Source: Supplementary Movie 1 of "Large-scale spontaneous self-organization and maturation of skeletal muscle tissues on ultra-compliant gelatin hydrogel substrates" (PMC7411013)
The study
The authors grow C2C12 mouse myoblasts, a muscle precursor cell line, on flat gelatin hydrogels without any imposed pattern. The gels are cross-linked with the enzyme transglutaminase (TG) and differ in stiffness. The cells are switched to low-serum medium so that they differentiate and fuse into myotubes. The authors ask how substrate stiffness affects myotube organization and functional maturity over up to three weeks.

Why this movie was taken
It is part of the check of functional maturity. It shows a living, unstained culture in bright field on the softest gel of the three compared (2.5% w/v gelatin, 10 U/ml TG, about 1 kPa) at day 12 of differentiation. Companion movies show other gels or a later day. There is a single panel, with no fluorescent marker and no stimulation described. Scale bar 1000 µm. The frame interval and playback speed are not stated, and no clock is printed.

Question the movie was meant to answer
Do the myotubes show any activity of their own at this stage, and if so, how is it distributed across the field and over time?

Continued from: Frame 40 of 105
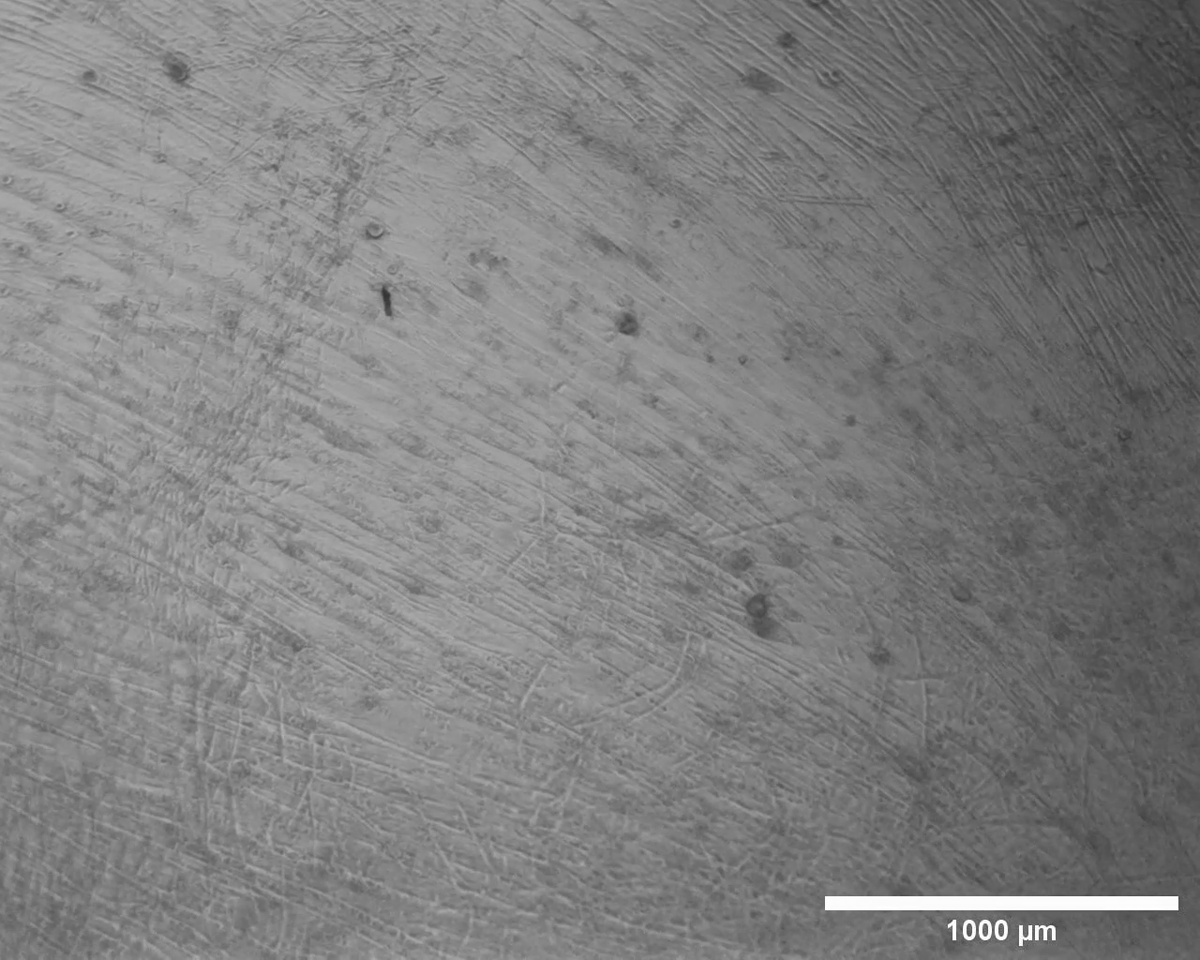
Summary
By day 12, C2C12 myoblasts have formed a sheet of locally aligned myotubes on a soft gel, and the sheet contracts repeatedly without described stimulation. Probably, membrane depolarization releases calcium from the sarcoplasmic reticulum, cross-bridges shorten the bundles, and attached cells and compliant gel are pulled along. The movie shows only the displacement. The culture begins partly contracted and relaxes by frame 3. Eighteen twitches follow in 105 frames. In each, tissue converges from several sides: lower-centre bodies travel about 90–120 µm up and left, upper-left tissue moves the opposite way, and upper-right tissue moves down and right. Bundles in the left and middle of the field shorten by about 5–8% at full contraction, while tissue right of the lower-centre bodies moves far but hardly changes length. The upper regions usually start and let go first. Most recoil takes one or two frames, with a slow tail. The sheet ends within about 4 µm of its rest position, so it neither tears nor slips. Real times are unknown.

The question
Yes: the myotubes contract on their own, as far as an unstimulated bright-field movie can show. Opposing motion rules out drift (frame 7), the return stroke follows (frame 9), and recurrence is clear throughout. Activity spans much of the millimetre-scale field. Shortening is strongest in the lower middle, middle left and an upper band; the largest displacements, at lower centre and to its right, are mostly tissue carried along. Passive compression cannot be told from active shortening in any one bundle. Peaks in the lower centre are 2 to 11 frames apart, most often 5. This is a loose rhythm with longer rests (about frames 41–44 and 64–70) and close pairs (frames 31 and 33, 58 and 61, 84 and 87). There is no frequency in hertz and no calcium signal. A companion movie of the same gel at day 14 adds a contraction held for about 30 frames; none of the twitches here is held like that.

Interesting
1. Distant myotubes twitch nearly together, and the upper right moves ahead of the lower centre in sixteen of eighteen beats (for example frames 11–12, 19–20, 32–33). In the first and thirteenth beats (frames 7–8 and 79–81) it lags instead. The order is therefore a preference, and activity probably starts at more than one site. In rat myotube cultures without neurons, field potentials fire in near synchrony and spread at 150–200 cm/s, perhaps through incomplete fusion [PMC5095645]. At that speed this field would be crossed in about 2 ms, so a lag of a whole frame may need slower relay, failing conduction or mechanics. The order is fairly certain; the cause is not. Fast calcium imaging under blebbistatin would show whether the sequence survives without force, and a gap-junction blocker with dye transfer would separate junctions from cytoplasmic bridges.

2. In three close pairs the upper regions contract again before the lower centre has relaxed. The next peak comes 5, 11 and 5 frames after the second beat of the pair, so the early beat neither always resets a pacemaker nor always causes a pause. Several competing pacing sites are possible, with low confidence. Longer, time-stamped recordings with timed local stimulation would test it.

3. Peaks repeatedly reach about 105–120 µm and recoil almost completely, which suggests consistent recruitment and elastic attachment. Second beats of pairs (115–121 µm) do not exceed the larger isolated beats (116–120 µm), so there is no clear summation. I am fairly sure of the repeatability; the frame spacing may miss true peaks. Traction microscopy with beads in the gel and paired pulses could separate force from compliance.

